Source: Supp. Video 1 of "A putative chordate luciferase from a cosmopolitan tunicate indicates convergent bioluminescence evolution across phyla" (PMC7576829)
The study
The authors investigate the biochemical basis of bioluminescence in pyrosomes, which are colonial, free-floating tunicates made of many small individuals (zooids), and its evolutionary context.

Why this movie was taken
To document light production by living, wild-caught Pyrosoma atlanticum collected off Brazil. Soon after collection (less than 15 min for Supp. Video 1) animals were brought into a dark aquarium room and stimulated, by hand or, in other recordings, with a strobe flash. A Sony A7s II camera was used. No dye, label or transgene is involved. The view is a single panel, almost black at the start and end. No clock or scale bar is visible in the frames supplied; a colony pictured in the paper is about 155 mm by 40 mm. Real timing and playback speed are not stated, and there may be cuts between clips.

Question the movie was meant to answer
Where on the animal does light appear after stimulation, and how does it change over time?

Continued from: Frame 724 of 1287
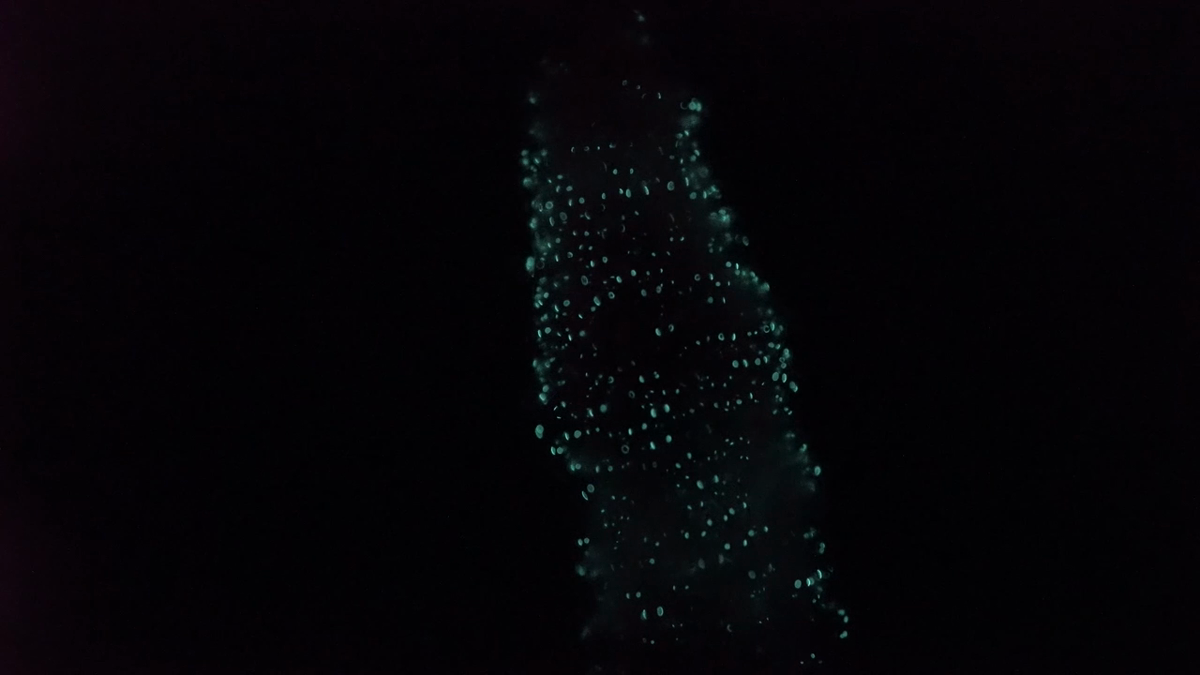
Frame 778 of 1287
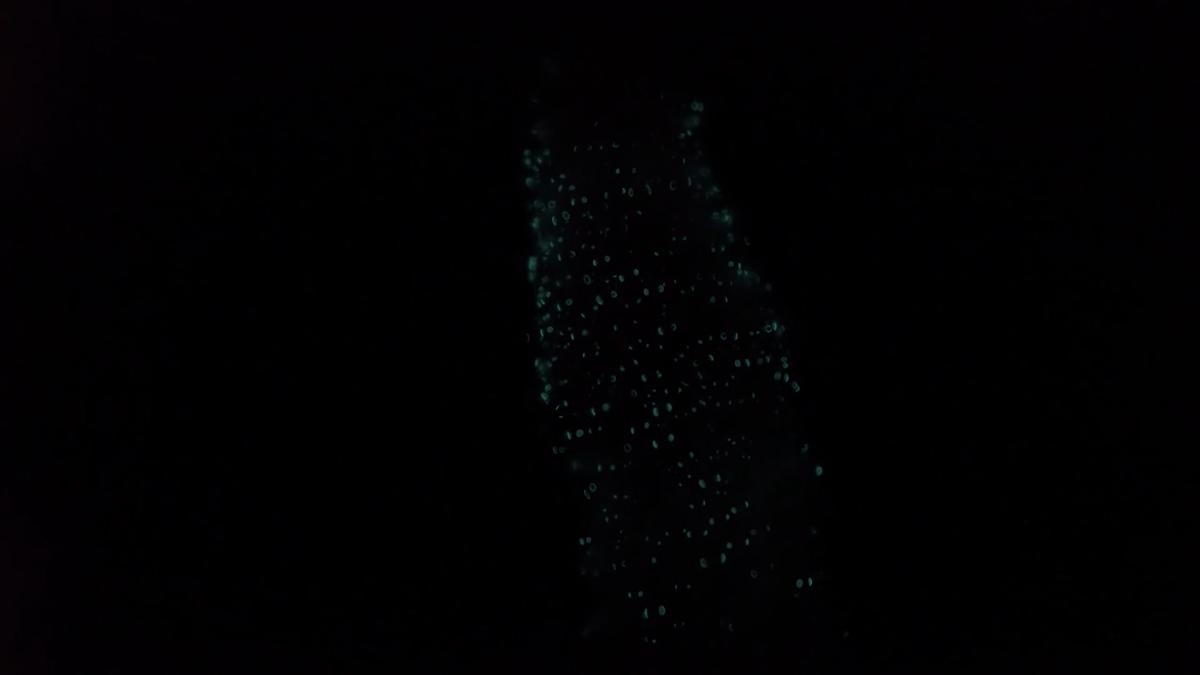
The zooids reach a plateau at which recruitment and shutdown overlap. The sparse central patch gains many small organs while most of the wall stays lit, so its zooids were mainly late responders, not permanently silent or obscured as I suggested. Their delay may reflect higher thresholds or triggering by neighbours' light; filling in among lit zooids fits relay but does not prove it.

Meanwhile, a few organs run down early: a large one on the lower part of the crowded flank dims while nearby organs hold their brightness, and some near the lower opposite flank weaken too. This local dropout probably marks the start of physiological decay, with each zooid's excitation ending on its own schedule, although slight turning of the colony could hide flank organs.

The later, much steeper dimming affects nearly all organs and the background together, so it is probably another editing fade. It cuts off the decay and prevents measuring how long this response lasts.

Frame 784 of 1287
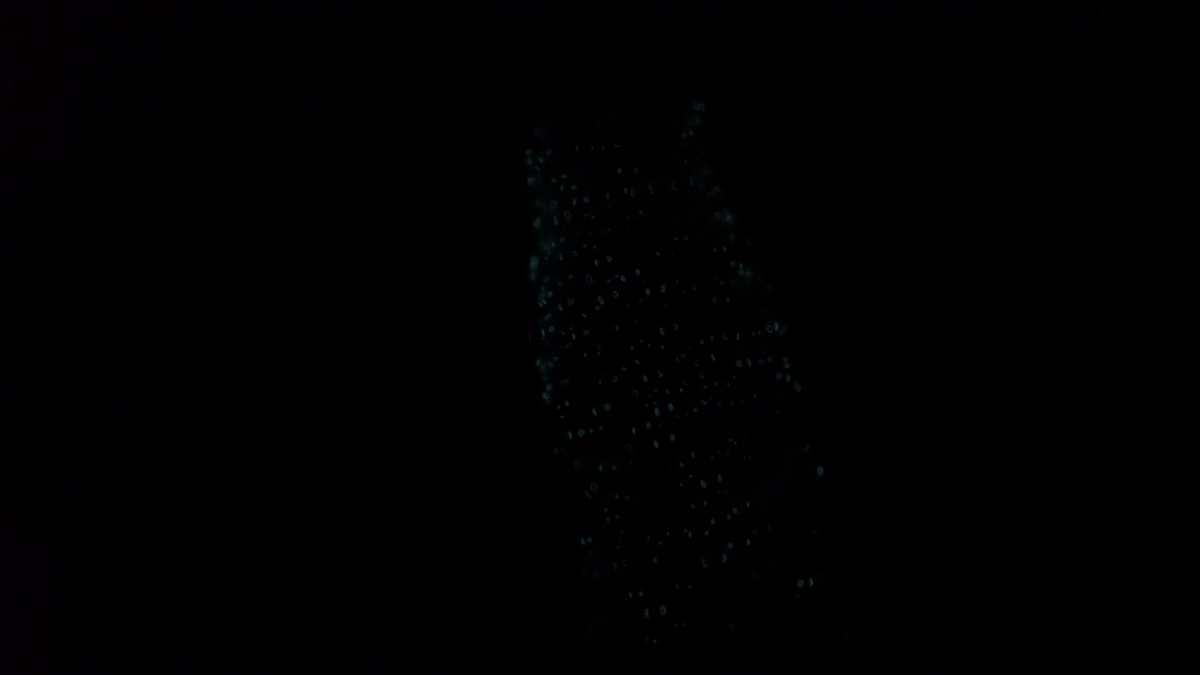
The zooids show no visible change in their luminous state. The same light organs keep their positions and their rank in brightness, with the strongest flank organs still standing out and the small late responders of the central patch still just detectable. All of them lose most of their light together within six frames. No group fails first, in contrast to this clip's earlier shutdown, when organs dropped out unevenly over roughly 100 frames, so this supports an editing fade over a sudden end to light production.

The colony was therefore probably still glowing across most of its wall when the clip was cut. The few organs that had begun to run down before the fade cannot be followed further, because the weakest emitters now sink below detection whatever their zooids are doing. This clip thus gives one real decay followed by a broader second response, but not how long that second excitation lasts.

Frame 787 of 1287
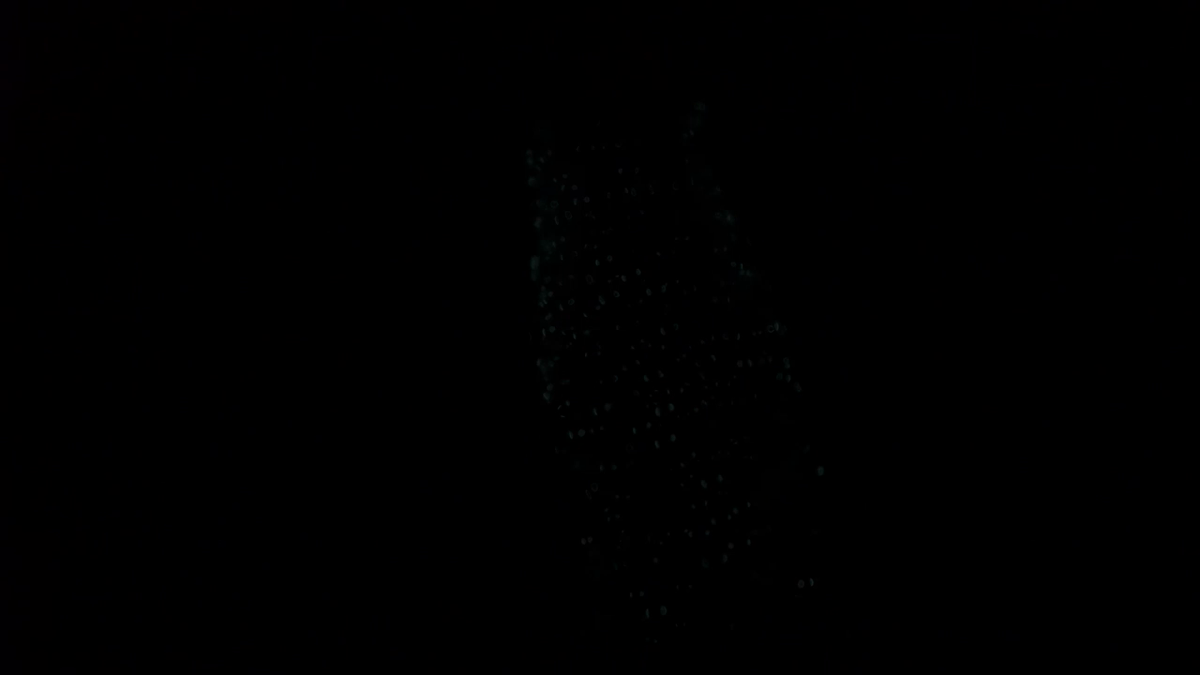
The zooids show no visible change in their luminous state as the clip fades almost to black. When the faint remaining signal is amplified, the same light organs still line both flanks and dot the wall, including many of the small late responders in the central patch. About half of the organs countable before the fade can still be found, the weakest having sunk below detection; no region has dropped out as a whole and no new organ has joined. The zooids were therefore probably still emitting when the editor cut away, and the earlier patchy shutdown remains the only convincing physiological decay so far.

The persistence of these organs over three frames cannot show whether those that had begun to run down were still declining, since the fade swamps any such slow change.

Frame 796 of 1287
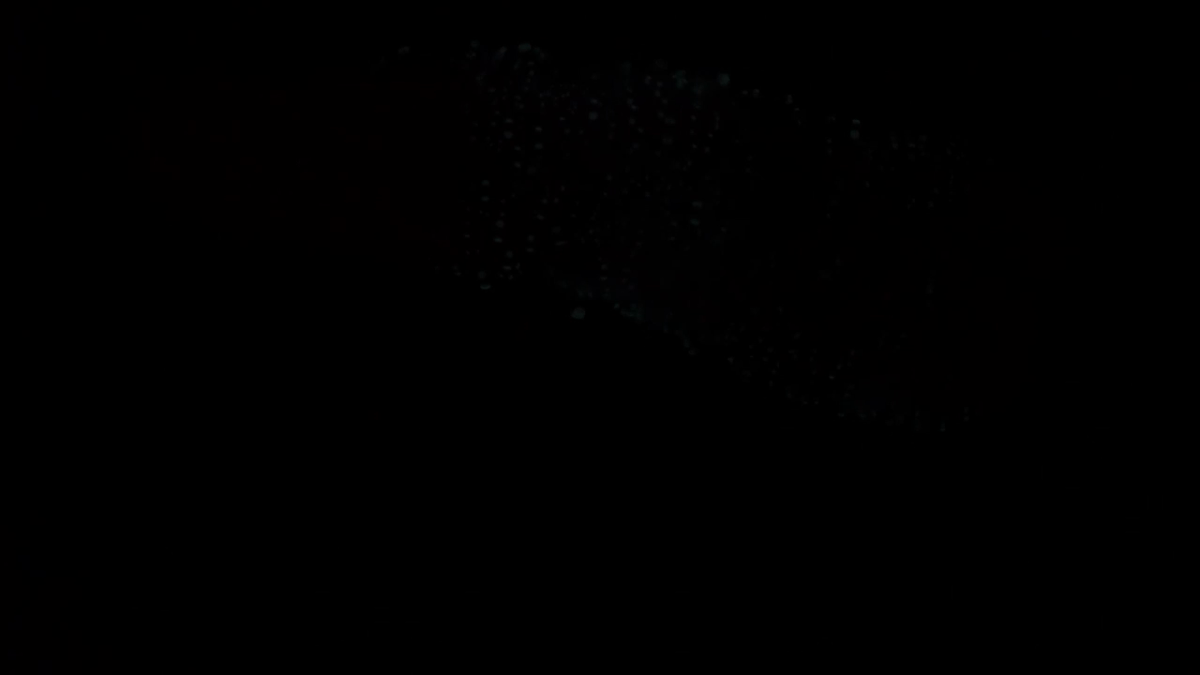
The zooids are already emitting in part of the wall as a fourth clip opens, so the start of its response is not shown. The pattern of light organs fits the colony of the third clip turned by about 60 degrees, so this is the same colony repositioned.

Light organs are densest in a broad band around the middle of the faint elongated form. Toward the blunter end they mark both flanks and leave the wall between them sparse; toward the tapered end they stop rather abruptly, and the faint form continues beyond with almost none lit. That stretch is the colony's tapered end. Its zooids lit up in the previous clip, so they can emit, and their darkness here means that excitation is regional or has not yet reached them, unless they are simply still too dim. Several organs near this edge fall into short rows across the tube, probably reflecting zooid arrangement. The clip is probably fading in, so no spread can be judged yet.

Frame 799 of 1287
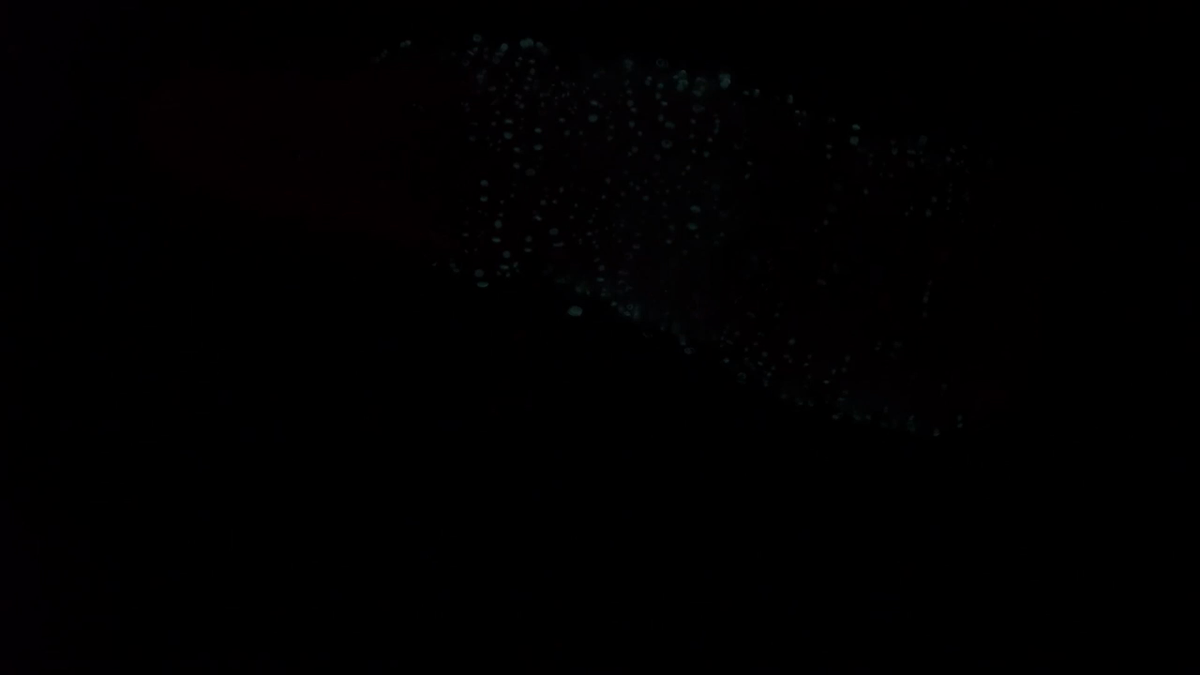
The zooids show no visible change in their luminous state. Light organs already detectable three frames ago keep their positions and relative brightness as the whole pattern strengthens, including the dense middle band and both flanks. This is therefore probably the editor's fade-in, with these zooids excited before the clip opens, and the weaker organs becoming visible need not be new recruits.

The tapered stretch beyond the abrupt edge does not fill in with organs as the signal rises, so its darkness is less likely to be an effect of the fade. A few organs continue past that edge along both margins, while the wall between them stays almost unlit, so its zooids are mostly not excited. The sparser lighting toward the blunter end also persists, so excitation there is probably regional. Spread still cannot be judged.

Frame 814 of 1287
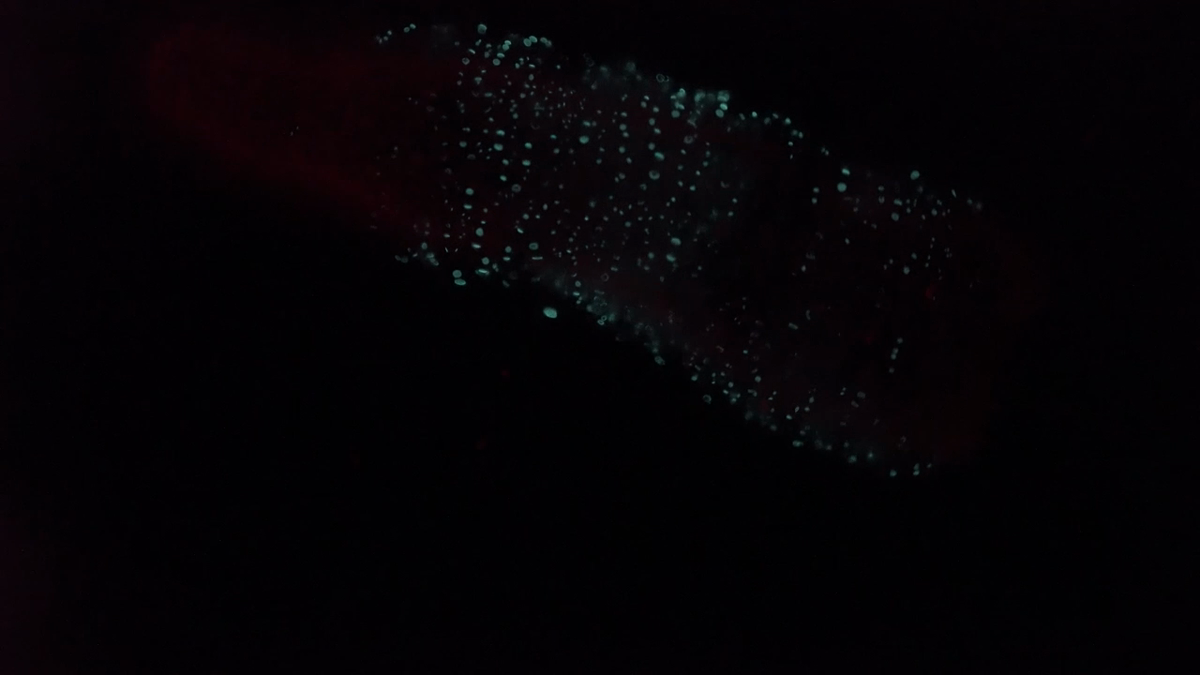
The zooids keep broadly the same regional pattern of excitation as the view brightens. The dense middle band and lit flanks strengthen in place along with the faint body glow, so most of this rise is probably still the editor's fade-in. Small, dim organs now also show beyond the formerly abrupt edge of the band, with a few well inside the tapered stretch. These could be weak emitters becoming detectable or new recruits; the fade prevents a choice.

The smooth outline continues into a rounded end, as in the earlier views of this colony. This is probably the closed tip, with the broader, blunter opposite end being the open one, as in typical pyrosome anatomy. Near the tip most zooids are still dark. The sparse gap between the middle band and the broader end persists, so light output there is also low. No travelling front is evident yet.

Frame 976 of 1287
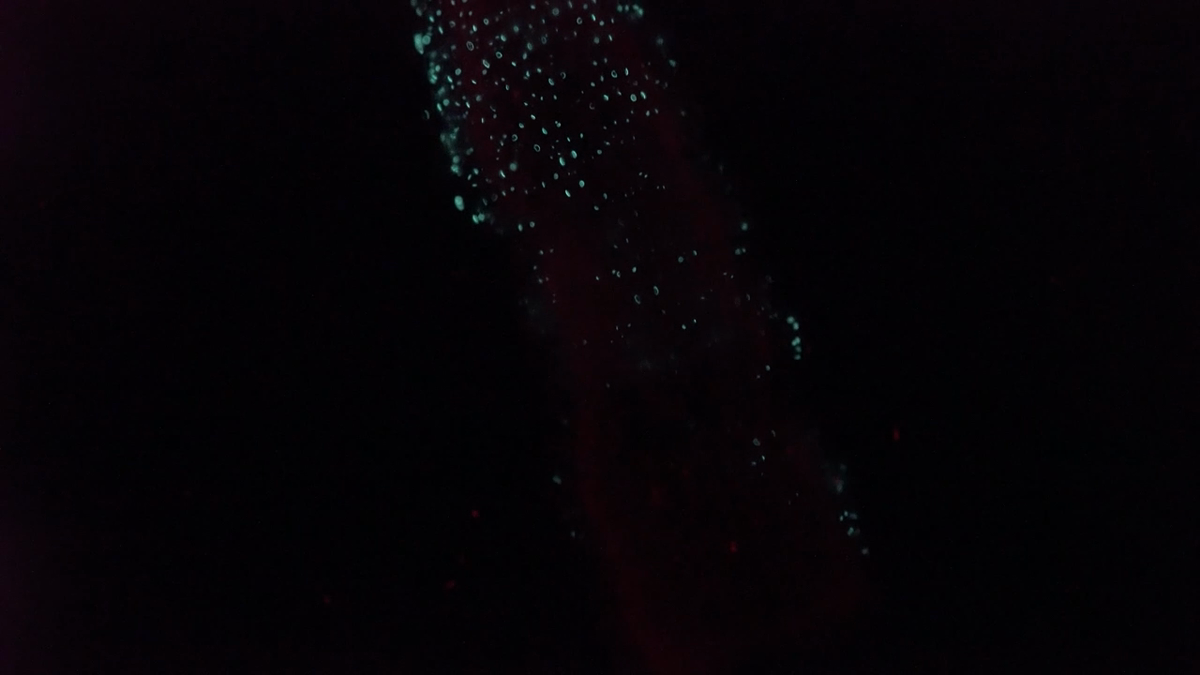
The zooids are passing light production along the colony: those toward the tapered end switch on as those behind them switch off. Using a conspicuous cluster of flank organs as a landmark, lit organs at first reach only slightly beyond it toward the tapered end. They then extend several times farther, until the colony's swing carries that end out of view. In one stretch ahead of the original edge, about one organ in ten is lit at frame 847 and about nine in ten by 916, so its zooids were simply awaiting recruitment.

Meanwhile organs near the blunt end fail first, then much of the middle wall, leaving scattered lights and a few on one flank. The body glow persists, so this is probably physiological decay, not an editing fade.

Later triggering toward the tapered end would explain both edges if each zooid glows for a limited time. This is the clearest travelling response so far and fits optical relay, although handling progressing along the tube is possible. Some fading organs look ring-like, so the rim may sometimes outlast the centre.

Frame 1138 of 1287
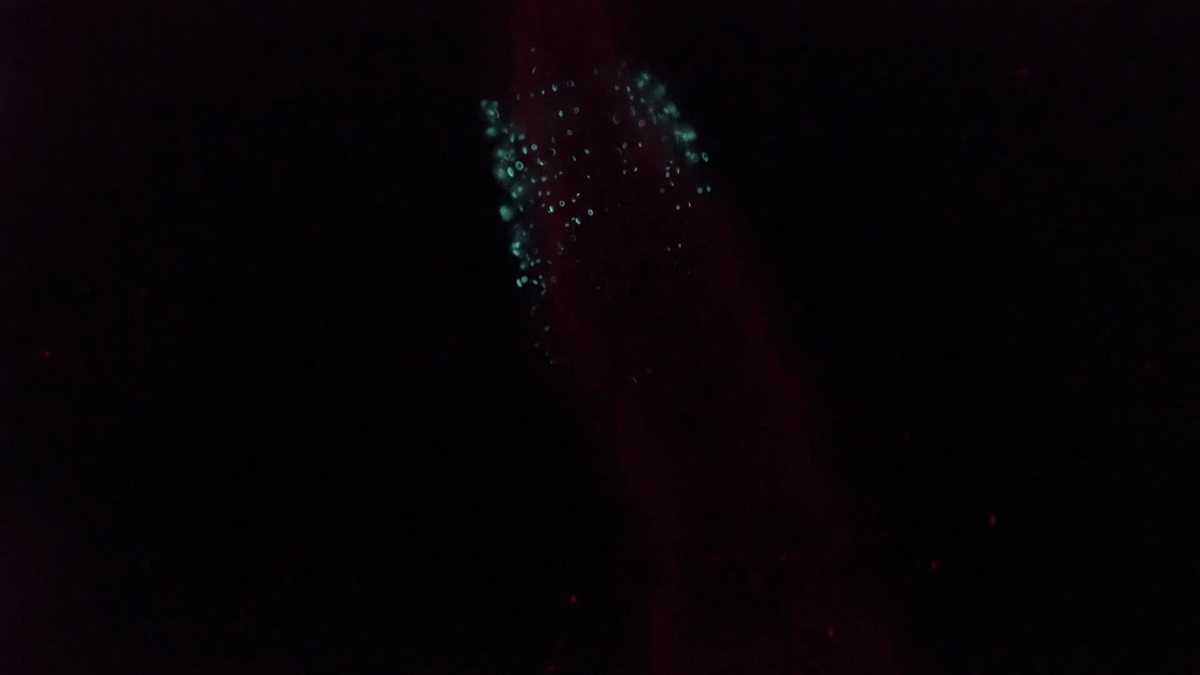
The zooids continue to shut down in sequence, so the trailing edge of the glow moves toward the tapered end. The scattered middle-wall organs fail first, then the flank cluster near the blunt end, and then the lower part of the crowded wall. The colony is also drifting, but one close pair, probably a single zooid's, gives a fixed reference: it first sits among lit neighbours, is left isolated as they go dark, and finally almost vanishes. The edge is therefore truly moving through the tissue, and the persisting body glow argues against an editing fade.

Dark zooids beside glowing ones do not relight. If light relays the response, recently excited zooids are probably refractory or need a stronger signal, which would keep the wave moving one way.

The leading edge has advanced too. A stretch near the tip was wholly dark when the colony's swing last hid it, about frame 860; when the drift brings it back, about four in five of its organs are lit. Its zooids were recruited out of view, so the exact moment is lost. The narrower form beyond them is the tapered tip, still almost without lit organs.

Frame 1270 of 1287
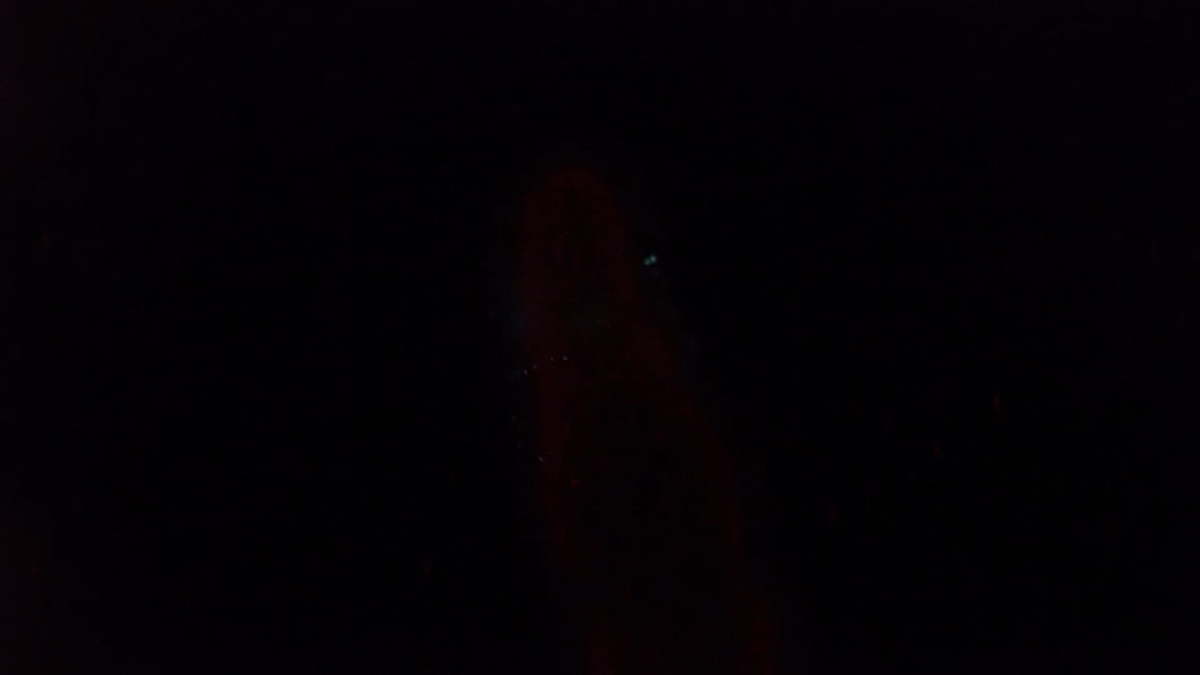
The zooids are completing the shutdown of this response, now patchily rather than in strict sequence. In the wall facing us, organs nearest the tapered end and on one side fade first, while a patch farther back stays lit. Both flanks then weaken together, leaving chiefly one close pair, probably one zooid's, beside the tapered end, and a few faint points. The body glow stays fairly steady through most of this loss, so it is largely physiological decay; only the last dimming probably includes an editing fade.

The one-way trailing edge I described therefore does not hold to the end. Differences in trigger time, excitation or reaction run-down could make neighbouring zooids stop unevenly.

The narrower form now drifts fully into view and ends in the same smooth, rounded tip seen when this clip opened. Few organs light there: its zooids may have high thresholds, or the response may have died out before reaching them. No dark region clearly relights.

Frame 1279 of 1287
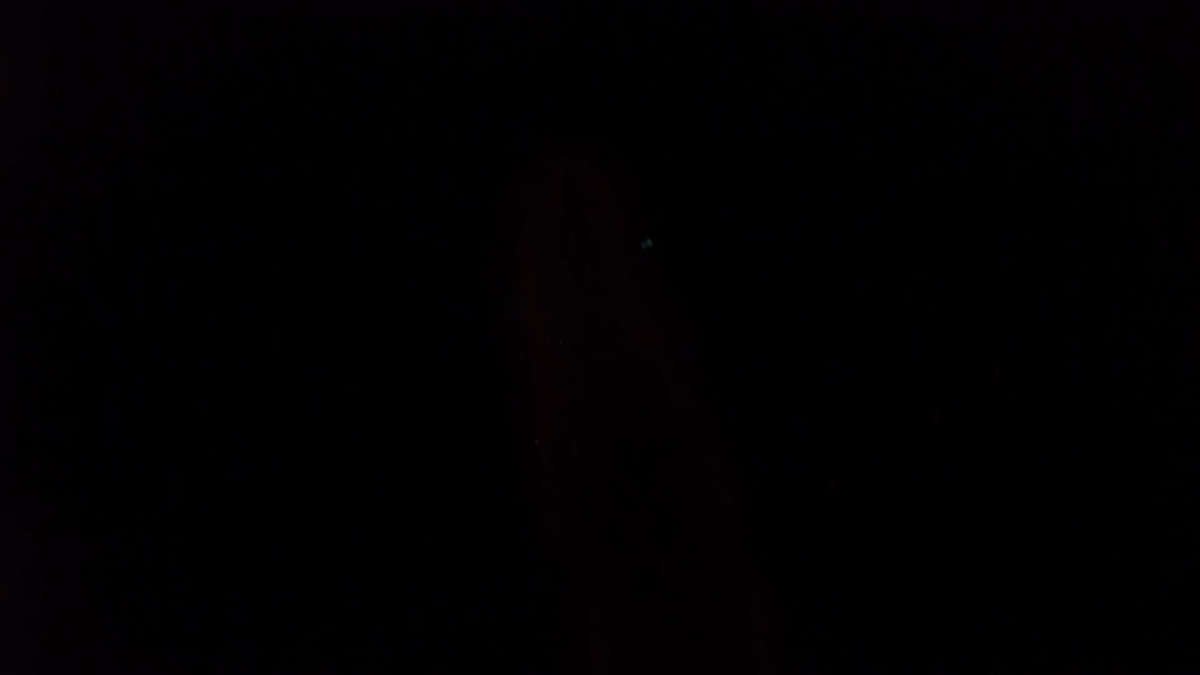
The zooids show no clear change in luminous state. The close pair beside the tapered end, probably one zooid's two light organs, outlasts almost everything else, and two faint points on the opposite flank stay just detectable. The weaker points near them drop out, but the body glow dims over the same nine frames, so this is probably the editing fade taking them below detection. Whether that last zooid was still running down cannot be told. Its persistence fits zooids ending excitation on their own schedules, with neighbours already dark.

The pair and the surviving points shift together in the same direction, so they are carried on one drifting colony and are not loose particles. The pair, and earlier some opposite-flank points, lie just outside the edges of the faint narrow form, as flank organs did in the first and third clips. This fits colony anatomy: light organs sit near the outward-facing oral siphons, inside a transparent tunic, while the visible form is probably the denser inner tissue, such as the zooids' guts, scattering dim working light.

